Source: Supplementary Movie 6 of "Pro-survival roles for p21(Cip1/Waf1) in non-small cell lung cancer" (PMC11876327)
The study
The authors use genetically engineered human non-small cell lung cancer cell lines and single-cell and long-term imaging to test what the CDK inhibitor p21 does during normal proliferation and after chemotherapy.

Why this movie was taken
It is one of a set of four long-term recordings (p21 wild-type or p21 knockout, each with vehicle or gemcitabine). This one shows NCI-H1944 cells (TP53 wild-type) with p21 knocked out by CRISPR/Cas9, treated with gemcitabine, a drug that targets DNA synthesis. Cells were imaged for about 1 day, gemcitabine (5 µM) was added for 3 days, then washed out and replaced with normal medium, and imaging continued for 24 days (28 days in total). Single panel, label-free transmitted-light (greyscale) images from a CellCyteX live imaging system; no fluorescent marker is shown. The printed clock is in hours:minutes, from 00:00 to 672:11, so about 4 h per frame (169 frames). Drug addition is expected near 24 h and washout near 96 h. Scale bar 100 µm.

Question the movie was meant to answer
What happens to the number, shape and growth of p21-knockout cells before, during and after gemcitabine treatment?

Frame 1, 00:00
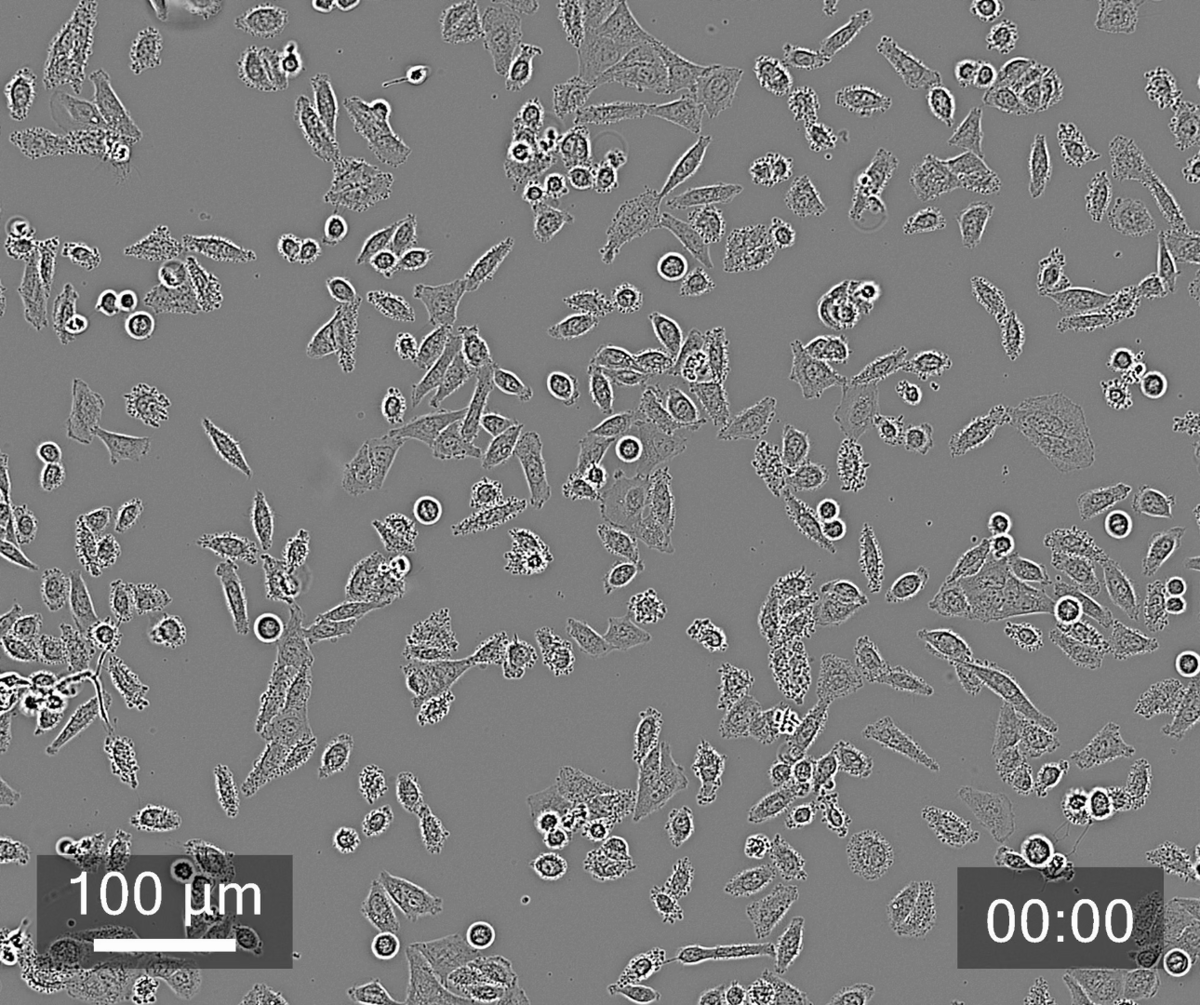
These are NCI-H1944 lung adenocarcinoma cells, adherent and still carrying wild-type p53, but with p21 removed. Normally, p53 responds to DNA damage by raising p21, which inhibits cyclin-CDK complexes, keeps RB-family proteins repressing cell-cycle genes and so holds cells in G1 or G2. Gemcitabine will test that missing brake: its metabolites deplete deoxynucleotides and enter growing DNA strands, stalling replication forks in S phase. ATR-CHK1 checkpoint signalling and p53's other targets, including pro-death genes, should remain, so the cells could pause, die, divide with damaged DNA or become enlarged and arrested. The long washout period asks which of these fates lasts and whether any cells resume growth.

At present the population is untreated and subconfluent, with ample free substrate. Most cells are attached as small spindles or polygons, singly or in loose clusters, and a few are already broad and flat, so large size is not by itself a drug effect. Some cells have rounded up, and one contains a dark central bar that is probably a metaphase plate; touching round pairs are probably new daughters. The culture therefore appears to be cycling. A few shrunken, lobulated cells suggest low background death, though one frame cannot confirm either rate.

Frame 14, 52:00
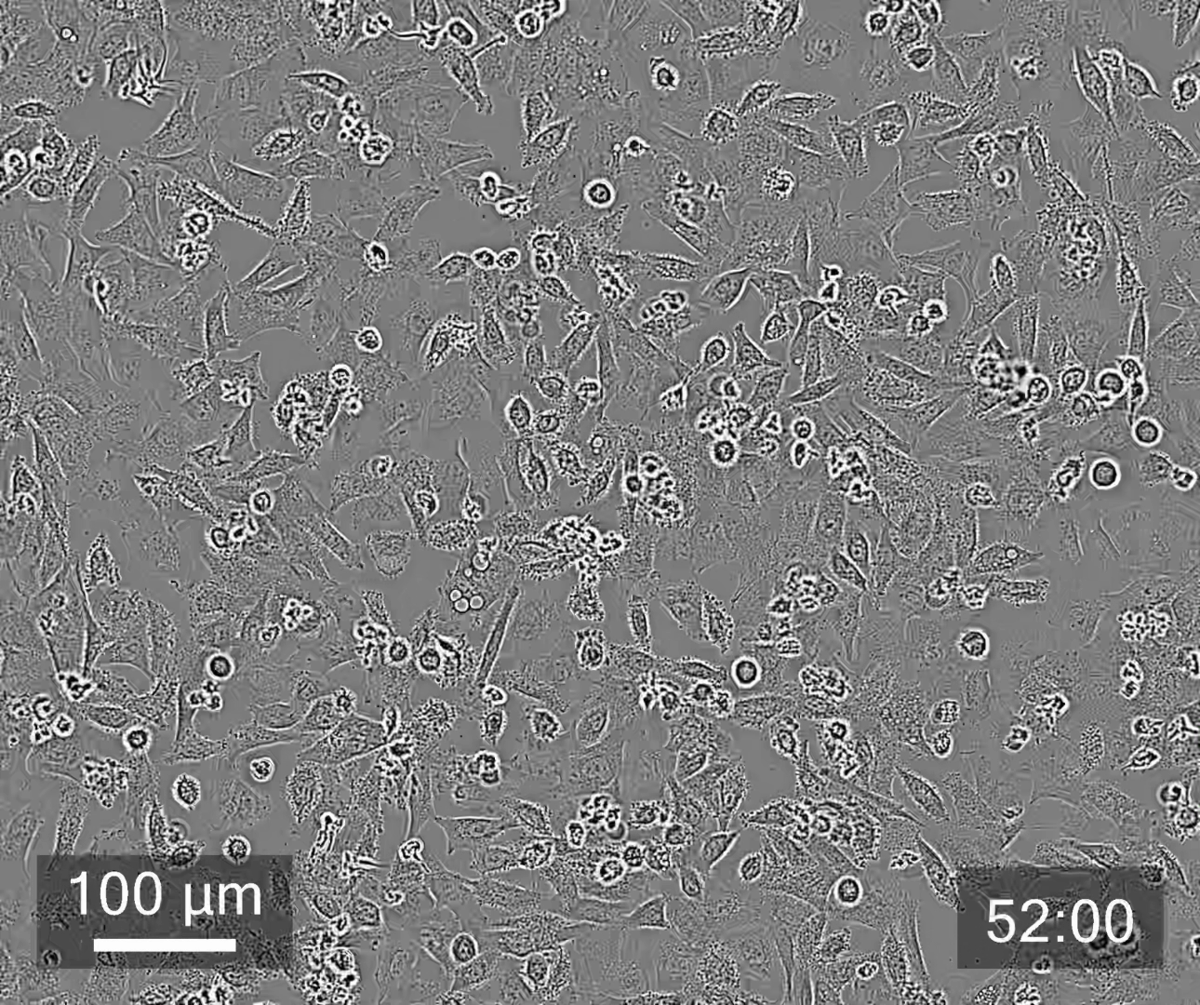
Before the drug, the p21-knockout cells proliferate: over the first day they fill in the gaps, with smooth round cells and touching daughter pairs appearing throughout, which supports the earlier view that the culture was cycling. After the expected gemcitabine addition near 24 h, they behave differently. By 36 h most cells have flattened and broadened into a nearly continuous sheet, but vehicle-treated p21-knockout cells also broaden and crowd together over these hours, so flattening alone is probably not a drug effect; time, density or a medium change could produce it. The clearer difference is division: smooth round cells and round pairs become scarce here from about 32 h, while they stay frequent in the vehicle culture through 52 h. The likely cause is replication stress holding cells in S phase through ATR-CHK1, which needs no p21.

Death then becomes more prominent. By 44–52 h shrunken, lobulated cells accumulate in clumps on the sheet, probably apoptotic, and one flat cell has developed large vacuoles, a sign of stress. The vehicle culture also holds some such clumps, so part of this is background death. Most cells remain attached about a day into treatment. A few smooth round cells persist, but these could be in mitosis or detaching to die.

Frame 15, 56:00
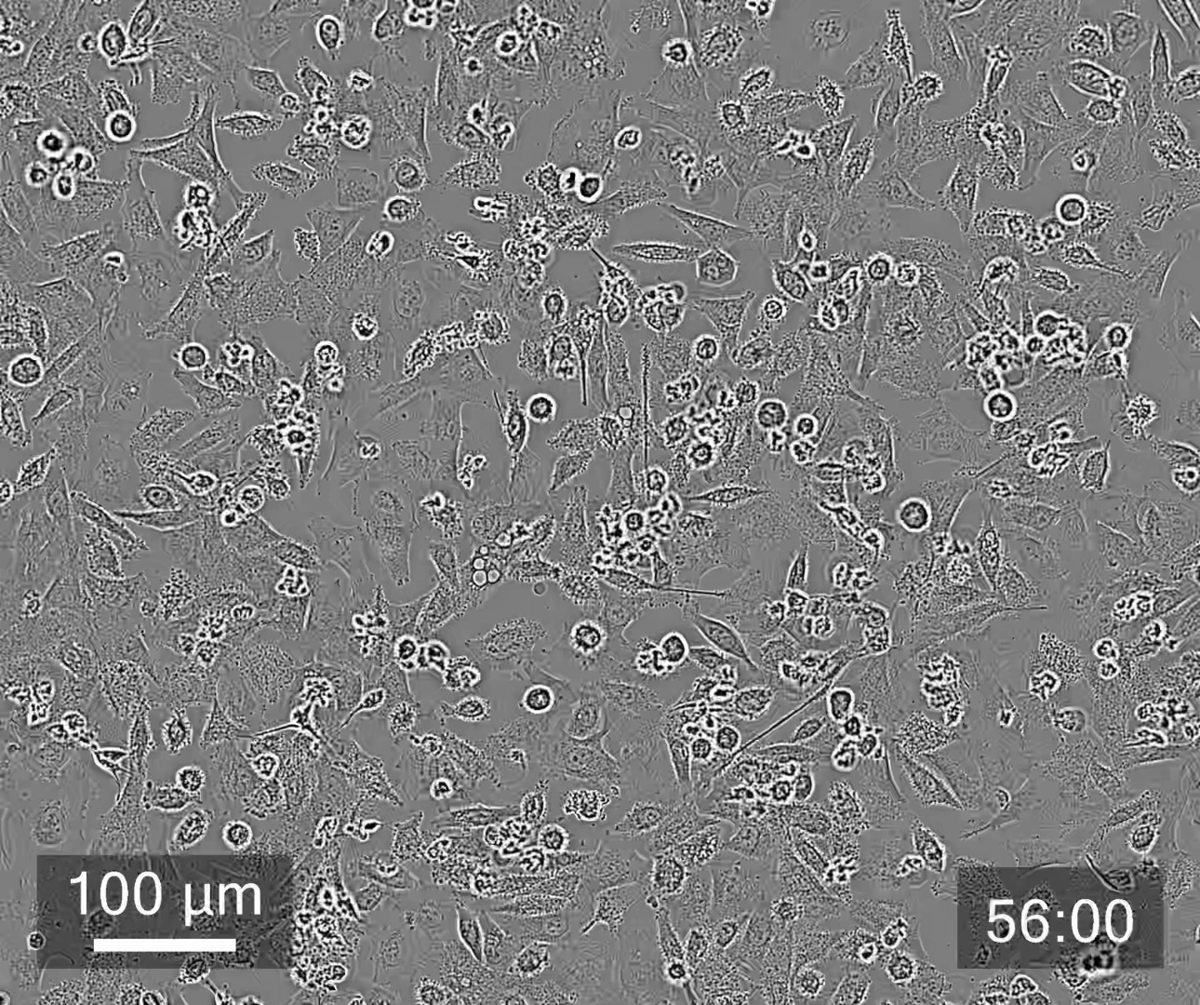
About 32 h into the expected gemcitabine exposure, some p21-knockout cells are losing their spread shape, while most remain attached. Near the lower right of the culture, one slender spindle contracts into a compact body beside a lobulated cell, while its larger spindle-shaped neighbour stays spread. Elsewhere, several cells now show long, straight, thin processes, one roughly 100 µm long. These are probably tails, left when a cell body contracts or crawls away while its tip stays anchored, although a stress-driven change in the cytoskeleton is also possible.

Clumps of lobulated cells persist among broad, flat survivors, so the response is mixed: continued death alongside probable S-phase stalling. The vacuolated cell is still attached, so vacuolation has not been promptly lethal. Smooth round cells also persist, but four hours between frames is long enough to miss a mitosis, so they do not show that division is continuing.

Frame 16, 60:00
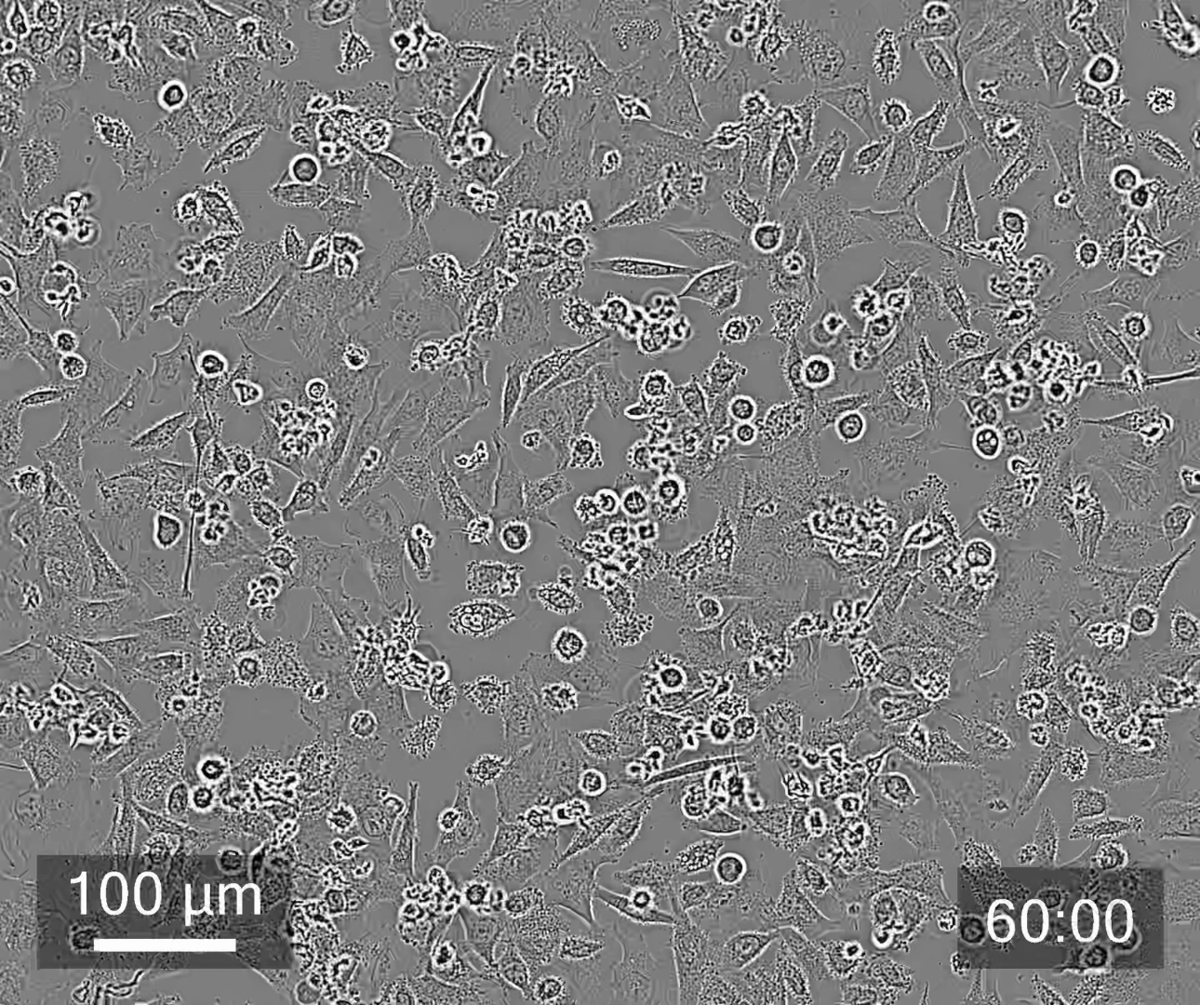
About 36 h into the expected gemcitabine exposure, the p21-knockout cells keep collapsing piecemeal while the flat sheet around them survives. Where a few small rounded or lobulated cells sat between spread neighbours, a much larger, heavily lobulated mass now lies, probably blebbing apoptotic cells drawn together, although drifting dead cells could have added to it. Next to it a narrow cell has contracted into a compact, refractile body that still trails a thin tail.

Most of the long, straight processes seen four hours earlier have gone and others have appeared, so they are short-lived. That fits retracting or breaking tails better than a lasting change in cell shape.

One rounded cell beside the large clump is probably the same one as before and now contains clear compartments, more suggestive of a stalled or dying cell than a normal mitosis. Touching round pairs are present, but their parentage cannot be followed. The vacuolated cell is no longer recognisable at its site, so it may have collapsed, detached or changed shape.

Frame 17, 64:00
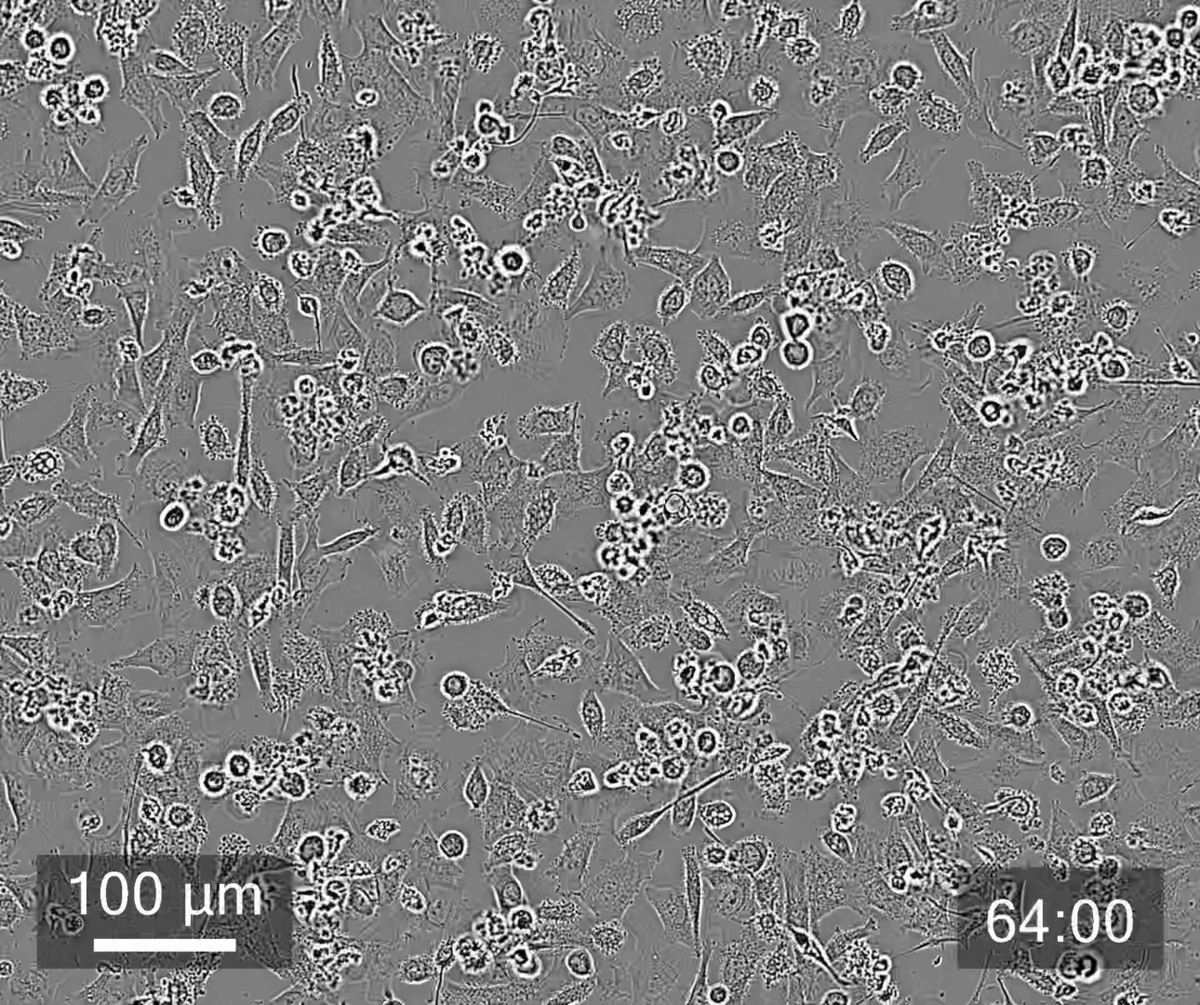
About 40 h into the expected gemcitabine exposure, loss now reaches the spread cells themselves, whereas earlier most of the flat sheet seemed spared. In the upper middle of the culture, several flat or spindle-shaped cells no longer occupy their places, and a patch of bare substrate has opened between the survivors. Some probably contracted or crawled aside, so the gap alone does not count deaths. Near its edge, one cell has drawn into a refractile body held by several tapering processes, as expected when actomyosin tension pulls a body in from its remaining adhesions.

A lobulated clump above the gap has largely gone, exposing flat cells, so dying cells probably detach and drift; clump size therefore understates cumulative death. Another clump persists and now includes a clear, empty-looking sphere, possibly a late-dying cell with a failing membrane or a swollen bleb.

Many cells remain attached, with no sign of net regrowth. Persistent smooth round cells still cannot establish mitosis.

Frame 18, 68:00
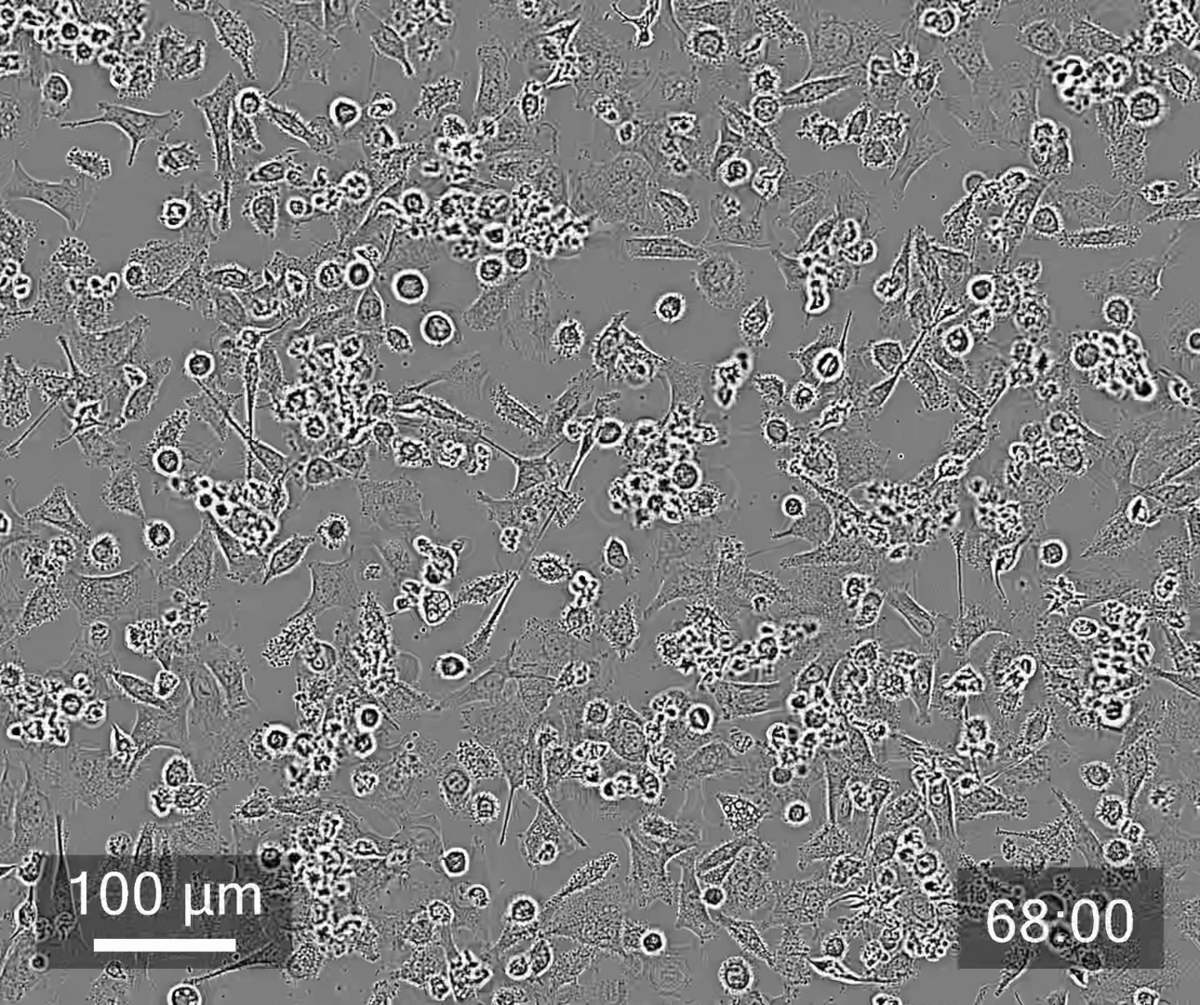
About 44 h into the expected gemcitabine exposure, the p21-knockout cells are still dying, and the survivors are pulling apart into islands. Dying cells gather into larger masses: in the upper left-centre, scattered lobulated cells have given way to a broad heap. At mid-culture, spread cells have withdrawn from above a persistent clump, widening the bare substrate. A thin strand now joins that clump to a fan-shaped cell below it, probably a tether left as cells contracted or separated.

The clear sphere has gone from the other clump, while a round neighbour remains. That fits rupture or detachment of a late-dying cell or bleb, though it could be hidden.

The prominent touching round pair above the gap has also gone without leaving an obvious flattened daughter pair, so it was more likely loosely attached or dying. Nearby, a round cell has a dark central bar, resembling metaphase. Without p21, damaged cells could more easily slip into mitosis, but one frame cannot distinguish this from condensed dying chromatin.

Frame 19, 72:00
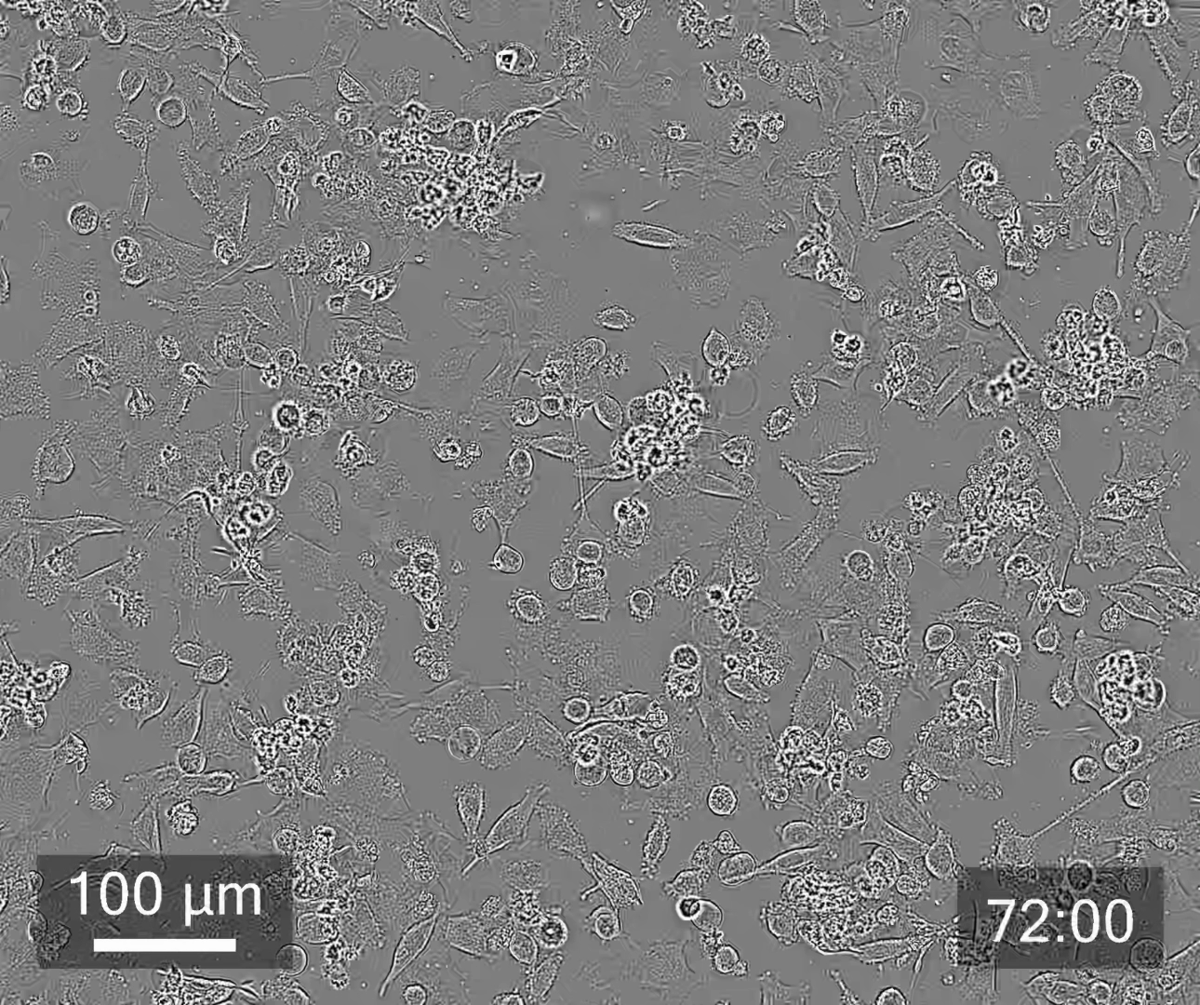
About 48 h into the expected gemcitabine exposure, the p21-knockout survivors stay anchored while the dying cells above them are redistributed. Loose clumps at upper left and lower centre have thinned or gone, exposing flat cells, whereas the upper-left-centre heap is more compact and lobulated masses on the right are larger. That fits detachment, drifting and clumping of dying cells along with some new death, so the rearrangement cannot be converted into a death rate.

At lower right, an angular cell is now joined to a spread neighbour by a straight strand over 100 µm long, probably another tail or tether stretched as the cells separated. A vacuolated cell visible at 68:00 is no longer recognisable; a granular round cell lies near its former place, so it may have rounded up, but identity is uncertain.

Many round cells look paler and larger. Swelling late in death is possible, but contrast softened across the field, suggesting a focus change. Regrowth is not evident.

